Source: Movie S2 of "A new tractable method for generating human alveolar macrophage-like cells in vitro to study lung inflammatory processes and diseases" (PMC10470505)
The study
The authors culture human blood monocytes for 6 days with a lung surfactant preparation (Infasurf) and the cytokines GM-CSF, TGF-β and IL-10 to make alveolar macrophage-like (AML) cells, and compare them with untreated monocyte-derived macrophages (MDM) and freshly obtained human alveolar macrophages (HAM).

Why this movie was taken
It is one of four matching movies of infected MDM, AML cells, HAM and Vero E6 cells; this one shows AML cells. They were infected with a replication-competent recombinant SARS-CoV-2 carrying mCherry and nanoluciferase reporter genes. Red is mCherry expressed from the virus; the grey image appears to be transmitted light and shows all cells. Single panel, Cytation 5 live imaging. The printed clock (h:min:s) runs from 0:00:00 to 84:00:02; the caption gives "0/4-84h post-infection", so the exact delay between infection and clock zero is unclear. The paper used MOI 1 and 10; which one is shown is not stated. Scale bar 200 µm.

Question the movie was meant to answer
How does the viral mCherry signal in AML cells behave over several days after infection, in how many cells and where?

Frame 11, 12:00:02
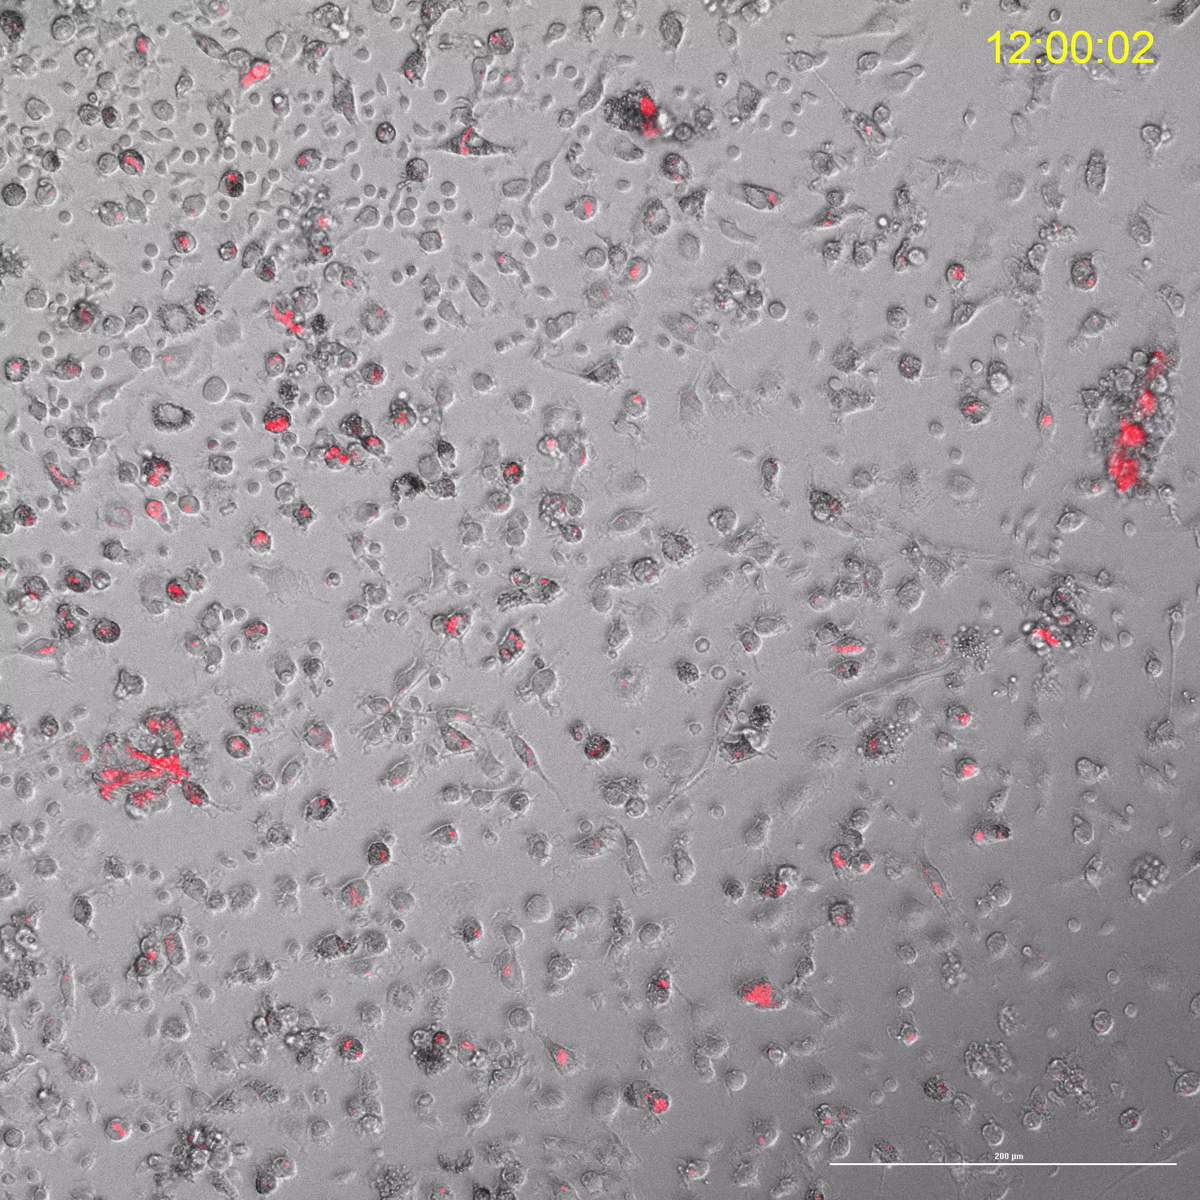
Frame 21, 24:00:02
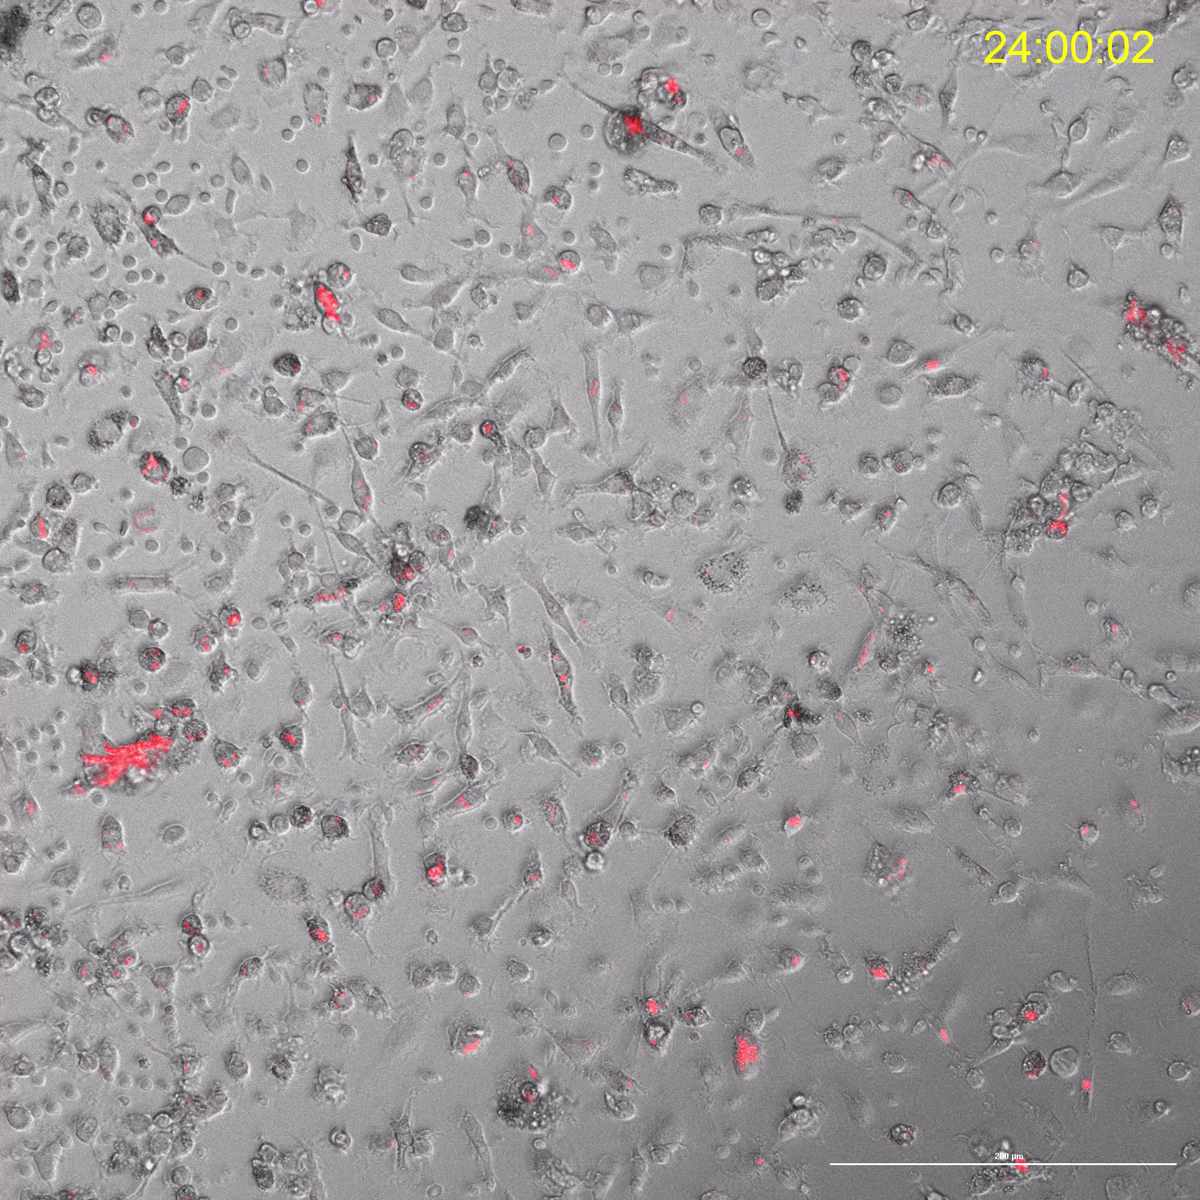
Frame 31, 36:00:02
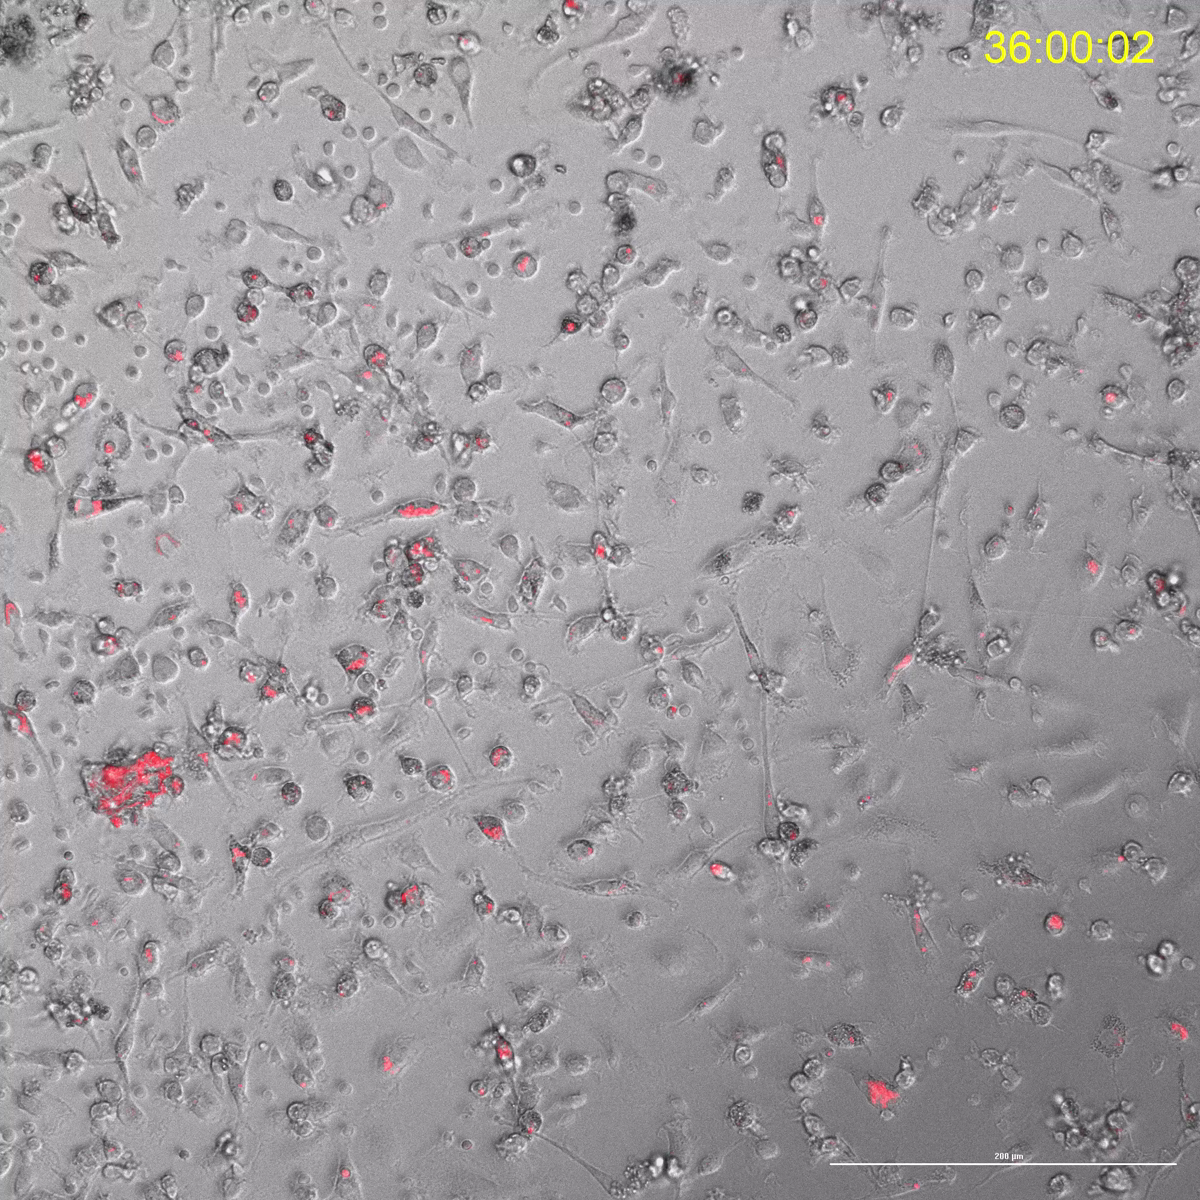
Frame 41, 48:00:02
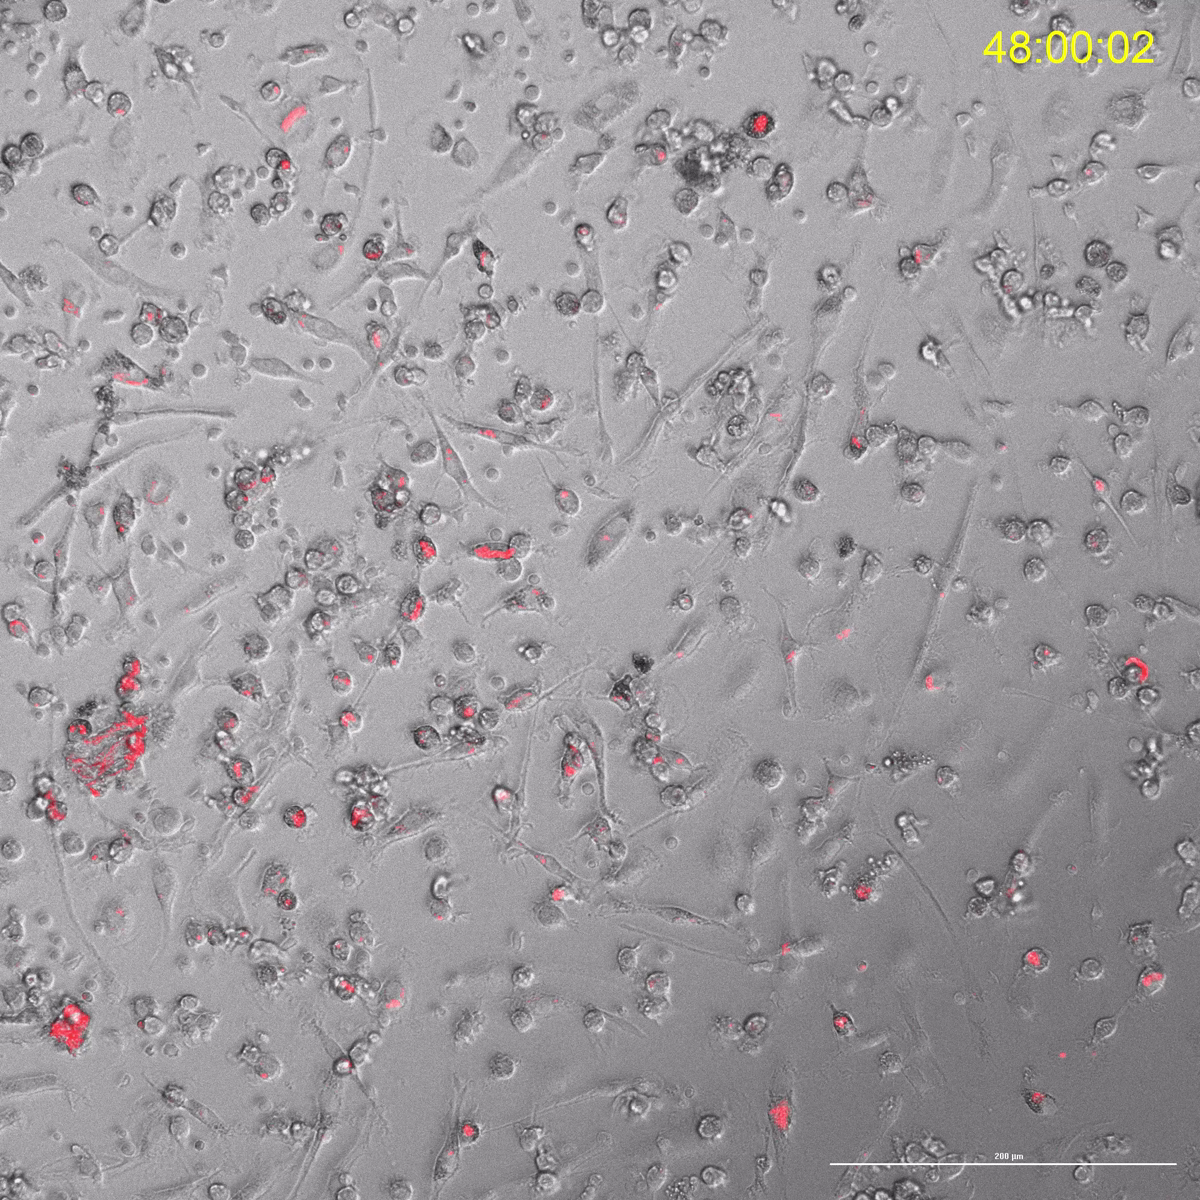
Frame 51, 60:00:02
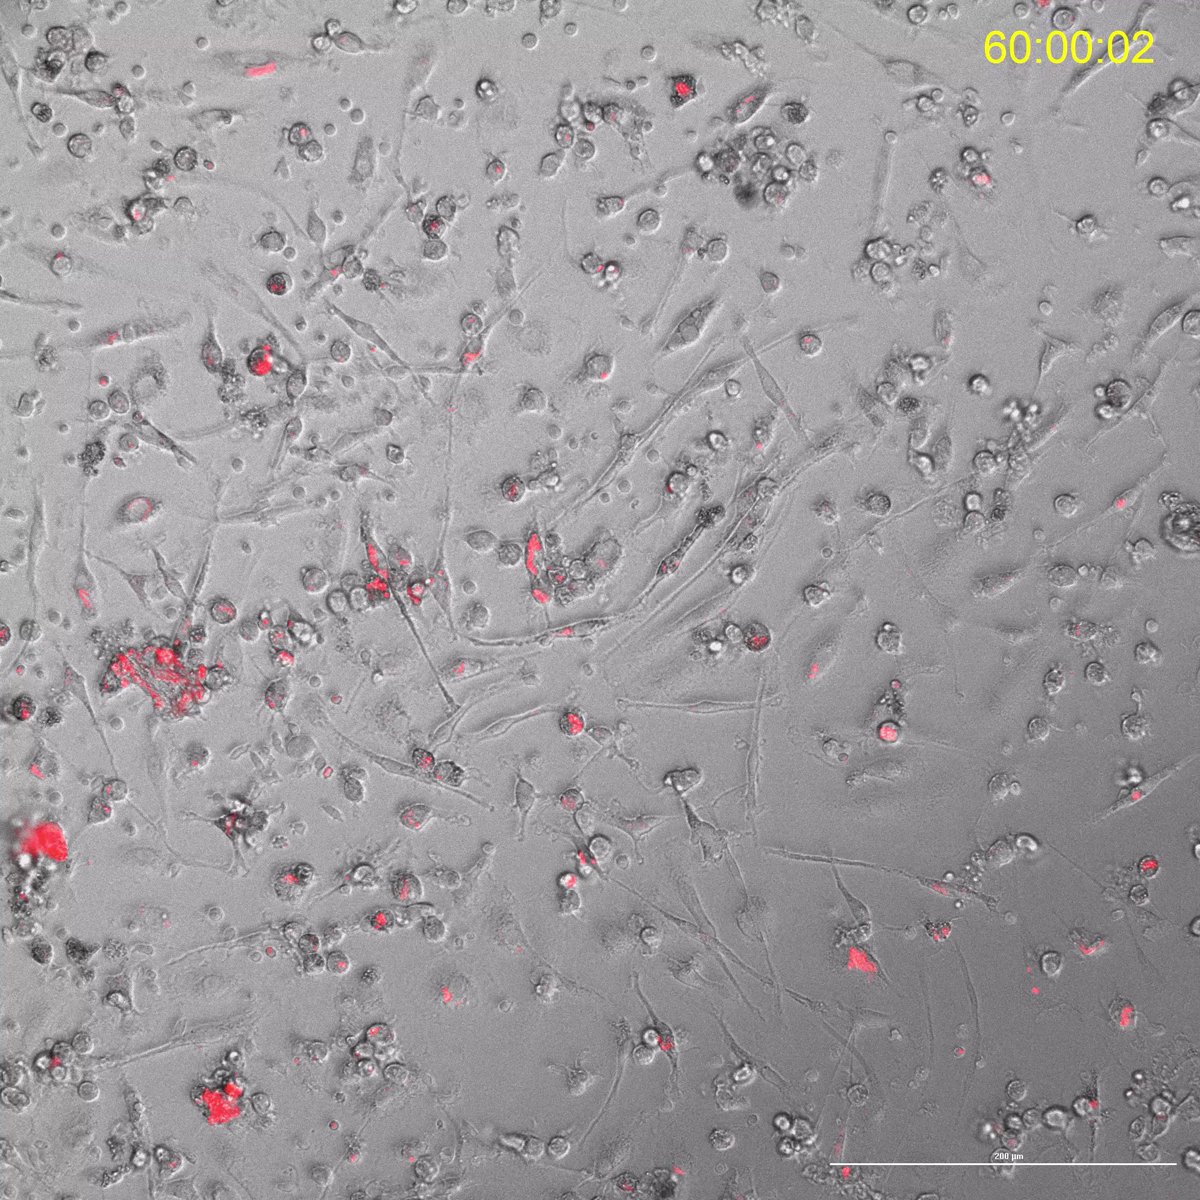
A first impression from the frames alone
Long-lived ring of reporter around a smooth, later refractile core: possibly a cell-in-cell structure. Seen: a faint U or broken ring is present near the same spot from 12 h, becomes an arc around a smooth oval at 60 h, and is a clear ring around a refractile centre inside a broad flat cell at 84 h. Identity across the 12 h gaps is inferred. The smooth core was estimated earlier at about 14 µm, probably larger than ordinary vesicles and perhaps comparable to the small smooth cells in this culture. The notes propose a vacuole or nucleus. A further inference is an engulfed whole cell, with reporter in the compressed host cytoplasm or the phagosome rim. The change from smooth to refractile could then be slow digestion or condensation of that core. A perinuclear ER or Golgi pattern is also possible.

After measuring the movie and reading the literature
Red U keeps its shape while turning
The glowing "ring" in one lab-grown lung macrophage is really an open, hooked U that keeps nearly the same outline in all seven pictures from 12 to 84 hours while pointing in different directions, which fits a stiff scrap or fibre better than a cell inside a cell, though its nature was not tested.

What could not be tested comes first. There is no z-stack, nuclear dye or uninfected movie, and no normal organelle could be followed as a benchmark. The nature of the object and whether it is inside the cell are therefore inference. Everything below concerns one object in one cell in one of four movies.

The first reader saw a long-lived red ring in a flat macrophage and suggested a cell within a cell. The object is real and persistent, but it is an open U. The 80-frame file has eight distinct images. In seven of them, 12 to 84 h, the U is near the same spot, with a diameter of 11.1-11.7 µm. A template finds it at 7/7 times with scores of 0.88-0.98; nothing else in this movie exceeds 0.75. That secures the identity the first reader could only infer.

With each time left out in turn, the U matches its own outline better than its mirror image and better than an ideal arc at 7/7 times. It has one straighter, longer arm, and it points in different directions, turning by at least about 57 to 180 degrees between images.

Some measurements count against a perfectly rigid body. Some handedness margins are small (0.011 and 0.020). Traced length varies from 18 to 30 µm with threshold, so constant length is not shown. At 84 h the U is brighter, rounder and has a smaller gap. My attempt to measure host shape was unreliable.

The best reading is a stiff curved scrap or fibre carried by the macrophage (about 60%). Other sharp-edged red bars lie in the same culture, and the reporter, released by a 2A site, should fill the cytosol. The main rival is an organelle band on a turning nucleus (about 27%), since the U frames a nucleus-like oval. A cell-in-cell rim (about 6%) fits poorly: the gap stays open at 93-116 degrees at all six times from 12 to 72 h. The "smooth to refractile" change rests on the single 84 h image and could be a new vacuole, rounding or refocusing.

No match appears in the MDM, HAM or early Vero images; late Vero is untestable. The paper does not report it. Macrophages bending fibres and rotating phagosomes are known. The practical point is modest: some red here may not be virus expression. An uninfected well at the same display setting and a DAPI z-stack would decide.

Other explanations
1. Golgi, ER or lysosome band on a turning nucleus, about 27%. For: size and position suit a nucleus; AML inset of Fig 8F shows red spots beside nuclei; outline differs somewhat at 84 h. Against: same one-handed hook at 7/7 times over 72 h; no other such band scored above 0.76; reporter not organelle-targeted. Not excluded.
2. Engulfed whole cell with reporter in the rim (first reader), about 6%. For: refractile core at 84 h, partial closing of the gap then. Against: open gap of 93-116 degrees at 6/6 times from 12 to 72 h, hooked arm, no distinct inner cell at 12-48 h. A separate late vacuole or engulfment beside the U at 84 h remains possible.
3. Vacuole or phagosome rim, about 4%: should be closed and change size.
4. Different cells at each time, about 1%: against it, the same distinctive outline 7/7 times.
5. Display artefact, about 2%: noise or compression would not give one turning shape. But the dark U in grey is not independent evidence, since faint red pixels lose about 20-25 green units in the overlay anyway.

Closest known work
Nearest: PMC12998087 (opened, passages read): NR8383 rat alveolar macrophages bend a long silver nanowire into an arc then a spiral during uptake; cites nanowires curled inside J774A.1 cells. Same: thin long solid held as a curve by a macrophage. Differs: known fibre, minutes, bending not steady outline. 
PMC9512794 (opened, passages read): phagosomes in macrophages actively rotate. Differs: small engineered particles, seconds to minutes.
PMC9603146 (opened, passages read): the reporter virus, fusion separated by 2A.
Not opened (search text only): PMC1524958 (magnetic particles turned in alveolar macrophages), PMC9262386 (macrophages engulf infected dying cells), PMC11853475 (Golgi can encircle the nucleus).
Left as new: only that one unidentified curved object kept its outline over 72 h at changing angles. If it is a fibre, this is a small extension in time of known behaviour.

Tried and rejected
Whole-field registration failed (peaks 3.6-4.4 SD, inconsistent with red), so cell displacement and "nearly stationary" were not measured. U at clock 0: no match; the view had shifted, so arrival is undated. Constant traced length: not upheld with scaled thresholds. Host outline for testing rigidity against cell shape: unreliable. Dark U in grey as proof of a refractile solid: rejected. Mirror-template scan: 0.80-0.84 at the site, 0.70 or less elsewhere, so a mirror U also stands out and handedness is a modest margin. A check gave no result (missing module).

